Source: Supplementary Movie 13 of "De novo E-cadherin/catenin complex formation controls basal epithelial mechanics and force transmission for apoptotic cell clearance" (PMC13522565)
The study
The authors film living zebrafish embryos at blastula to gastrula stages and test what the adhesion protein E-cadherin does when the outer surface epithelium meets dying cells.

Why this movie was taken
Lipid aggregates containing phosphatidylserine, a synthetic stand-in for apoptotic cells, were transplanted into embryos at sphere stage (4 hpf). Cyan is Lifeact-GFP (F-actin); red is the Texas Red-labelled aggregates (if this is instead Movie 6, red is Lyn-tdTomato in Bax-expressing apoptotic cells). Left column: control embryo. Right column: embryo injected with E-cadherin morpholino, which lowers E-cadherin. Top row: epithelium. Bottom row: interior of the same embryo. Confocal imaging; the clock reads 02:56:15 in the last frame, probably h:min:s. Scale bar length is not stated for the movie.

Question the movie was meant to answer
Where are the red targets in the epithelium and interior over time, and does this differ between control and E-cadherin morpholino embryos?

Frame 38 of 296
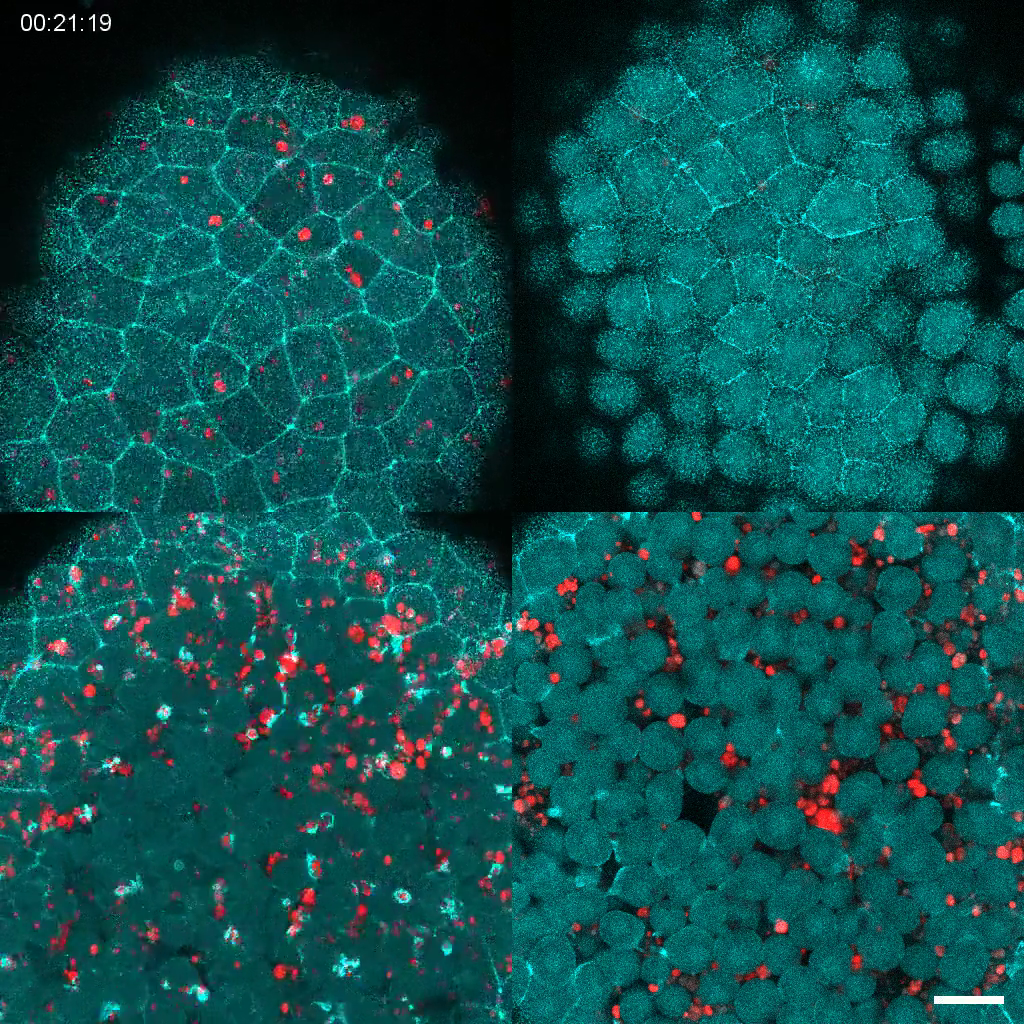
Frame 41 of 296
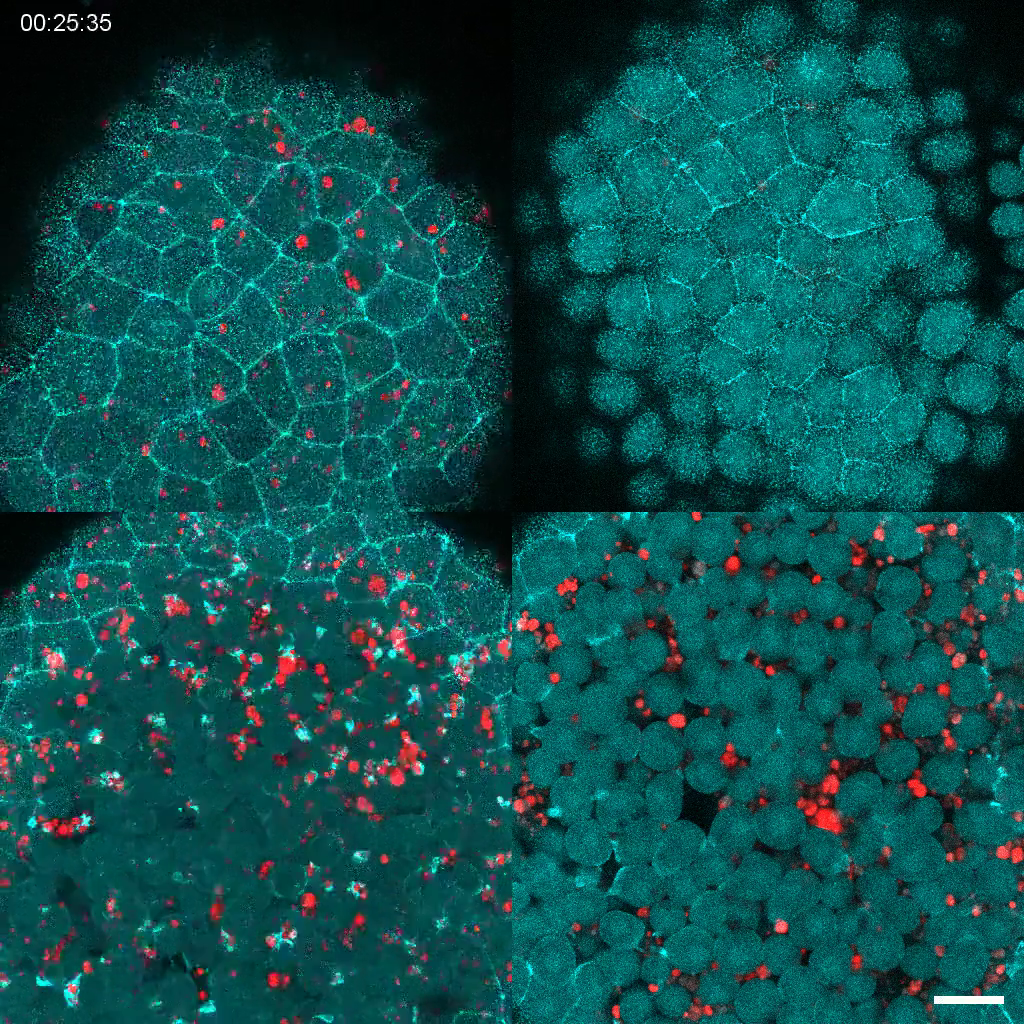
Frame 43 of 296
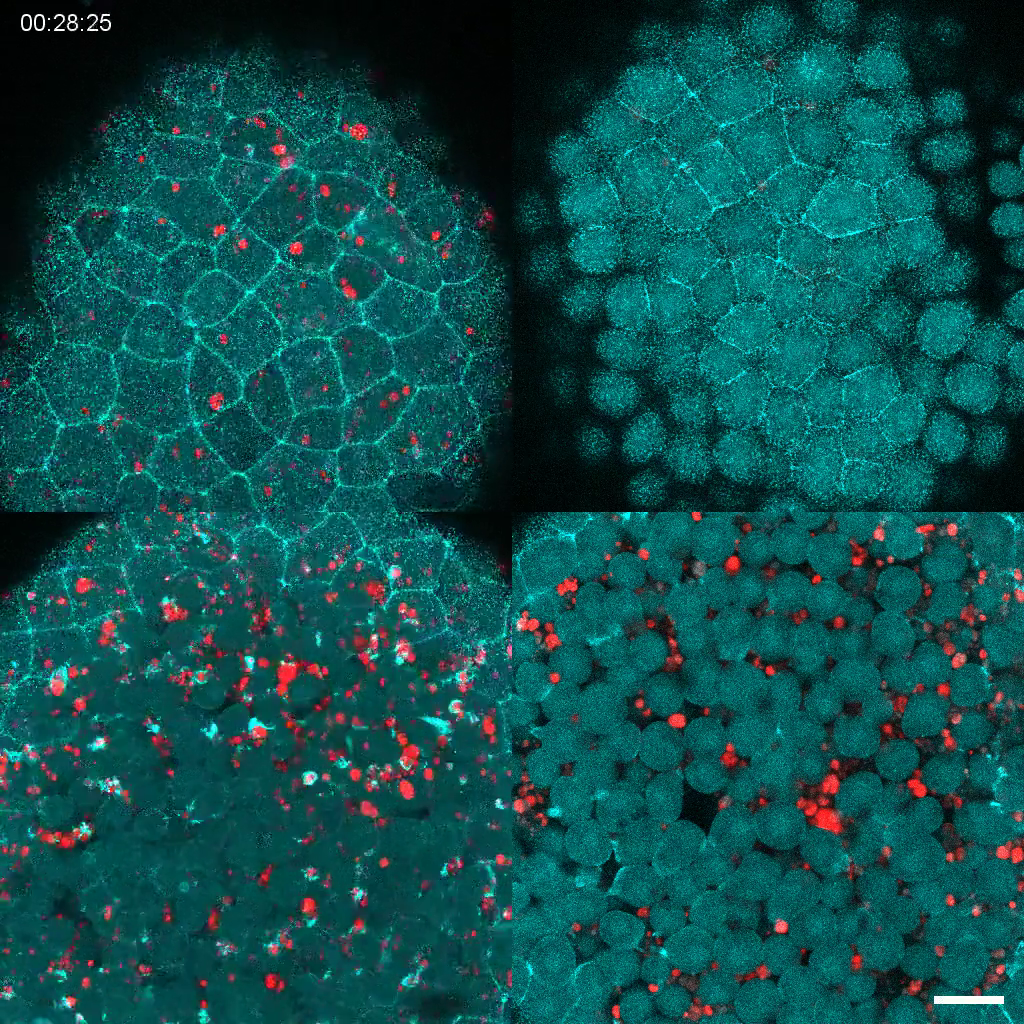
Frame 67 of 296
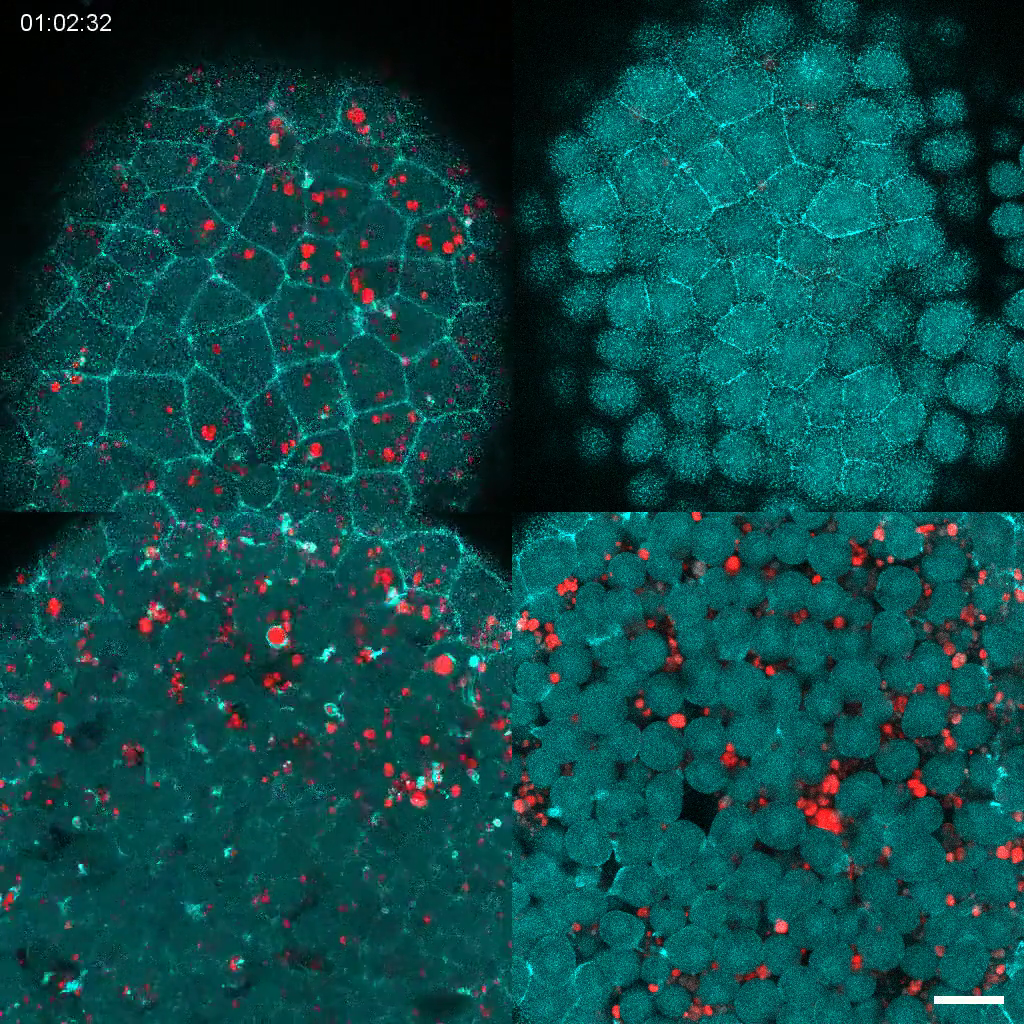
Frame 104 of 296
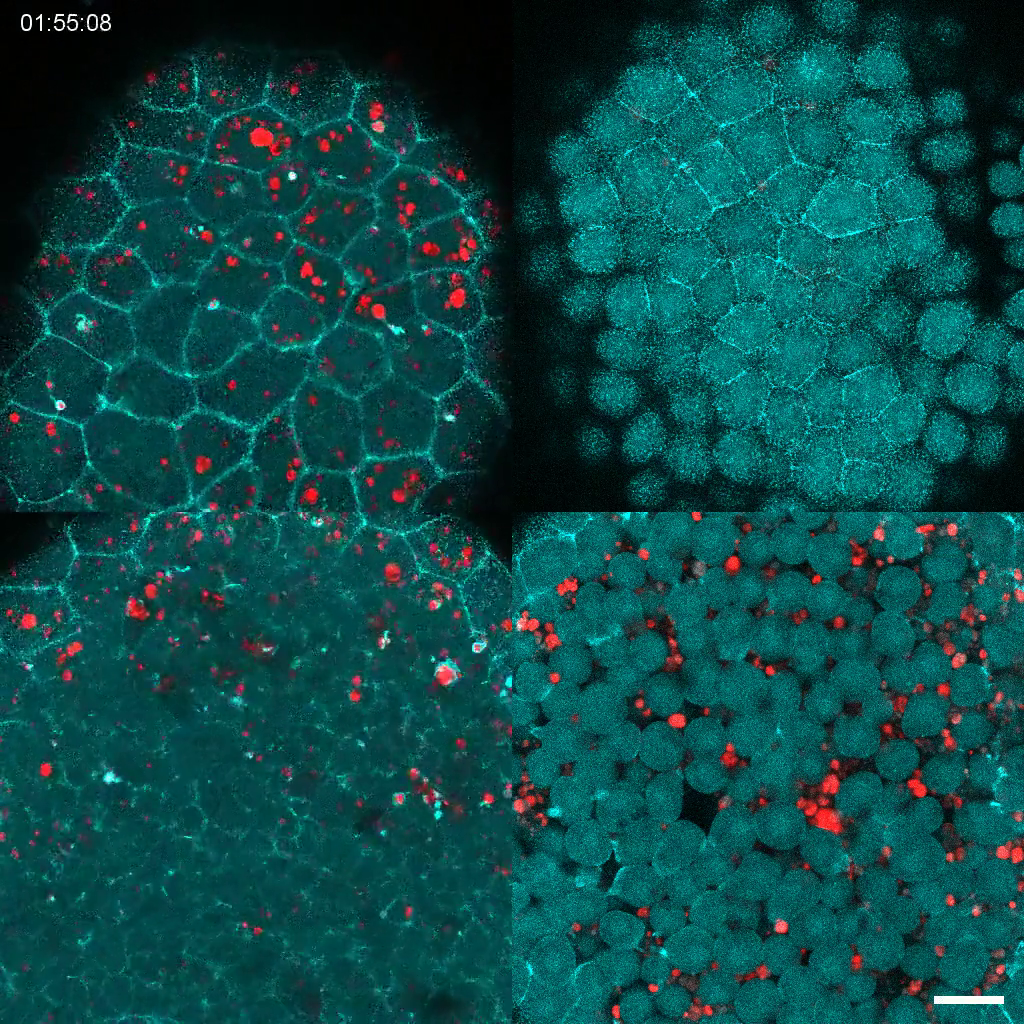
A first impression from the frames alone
A ringed deep target appears to rise into the EVL section. Seen: at about 01:02-01:04 a large round target in the deep section wears a nearly complete F-actin ring. From about 01:05 to 01:15 a mass of similar size appears in the EVL section at nearly the same lateral position, while the deep section keeps only a dim haze there. The notes treat these as two separate targets. Inference: they may be one object delivered or pulled upward after F-actin coating, which would join the fall in deep load to the rise in EVL load. The ring could belong to an EVL cup reaching down or to a deep cell passing the target on. A local shift of the section through a stationary, tall clump is the main alternative.

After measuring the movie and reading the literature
Surface cell swallows an actin-ringed lipid ball
One large lipid ball standing in for a dying cell gains an actin ring beneath the zebrafish embryo's surface layer, then within about one and a half to three minutes leaves the deep view and appears inside the surface cell directly above, which fits ordinary swallowing as the paper itself describes and illustrates.

What could not be tested comes first: the movie offers two optical sections, not a stack, and Lifeact in every cell. The object cannot be followed continuously in depth, and the cell that builds its actin ring cannot be named. Within those limits, the reader's suspicion that a ringed deep target and a mass in the epithelium are one object is well supported for this single target.

The movie is Supplementary Movie 13, so the red objects are phosphatidylserine lipid aggregates. The target, about 10 µm across, moves some 25 µm sideways in the ten minutes before, with an actin patch trailing it from frame 62. At frames 67 and 68 a ring covers 75-78% of its outline, against 17-22% in the two frames before and a median of 19% on deep blobs. Then the deep signal collapses and a body of the same area (229 against 228 px) stands a few pixels away in the epithelial section, inside one cell outline. The exchange takes one to two 85 s frames.

A shift of the section is the main alternative. Over those frames 72 deep and 61 epithelial blobs keep 0.97 and 1.02 of their signal. Close to the target, 12 deep blobs also hold, but 7 epithelial ones vary from 0.41 to 1.88, so a small local tilt is not fully excluded. Coincidence of two large objects is unlikely rather than impossible: one large pair matches in the movie, with P = 0.054. Nine of ten large deep losses have no such partner.

Across the control embryo, 48 transfers are found against a null of 24; the morphant's 6 do not exceed its null range of 0-6. A ring precedes 11 of the 48, against 161 of 1150 other losses, so the ring is seen here but is not shown to be a rule.

The best explanation is ordinary engulfment by an epithelial phagocytic cup. The paper says so of this movie, and Supplementary Figure 4E prints the sequence: cup in the interior, then aggregate in the epithelium. Movies 14 and 15 show it with E-cadherin and alpha-catenin. Nothing in the finding is new.

One side observation may be. Already inside the epithelial cell, the same phagosome is recoated by actin at frame 82, again at 87 and at about 98-103. Eight of 32 long tracks show some rise, but only three rings were clear by eye, one perhaps a closing cup. Such flashes are known in macrophages (PMC2920849); I found no mention in the source text. It rests on one embryo and one clear repeating phagosome.

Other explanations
1. Local section shift through a stationary tall clump (about 5%). Against: deep neighbours keep their signal, drift is small and alike. For: local EVL blobs range from 0.41 to 1.88 (n=7), so a small local tilt of the EVL section is not excluded.
2. Two separate targets coinciding (about 4%). Against: same area, place and time; null for large matched pairs is 0.078 per movie (P = 0.054). For: coincidences of smaller objects are common (null 24).
3. A deep cell makes the ring and passes the target on (about 3%). Not testable with ubiquitous Lifeact. Against: the paper attributes the cups to the epithelium, and EVL-only Lifeact in Movie 8 shows actin gathered at targets.
4. Display or splice artefact (<1%). Consecutive frames all differ and neither panel jumps.

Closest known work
PMC13522565 (opened): same organism, tissue, target and process; nothing is left as new in the finding itself. Its reference 8 (Hoijman 2021) on cups and arms is known only through this paper; the search in a check did not return it. For the side observation: PMC2920849 (opened): repeated actin 'flashes' on Cryptococcus phagosomes in macrophages, citing Listeria in epithelial cells and latex beads in macrophages; it found flashes extremely rare on beads. What would remain new is only the setting: embryonic surface epithelium and a lipid cargo. PMC12444860 (abstract only): PI3K pulses on zebrafish neutrophil phagosomes, also with beads; different marker and cell. PMC8585483 (abstract only): actin in macrophage cup closure.

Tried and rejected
First transfer detector: 41 events against null 13-24, but it missed this event because a neighbouring EVL vesicle lay in its window; the gain-based version made afterwards finds it (65,278,126), so that count is not independent of this event.
A ring as the general precursor of transfer: only 11 of 48 events against 161 of 1150 other losses; not claimed.
Size-matched large transfers: 1 of 10 large deep losses, P = 0.054; suggestive only.
MO contrast: 6 events against null range 0-6; not distinguishable from chance, though its loss candidates (1737) were as many as the control's (1321).
Local EVL blob control: 7 blobs, 0.41-1.88; inconclusive.
Not done: matching Supp Fig 4E to this movie; cup ownership.

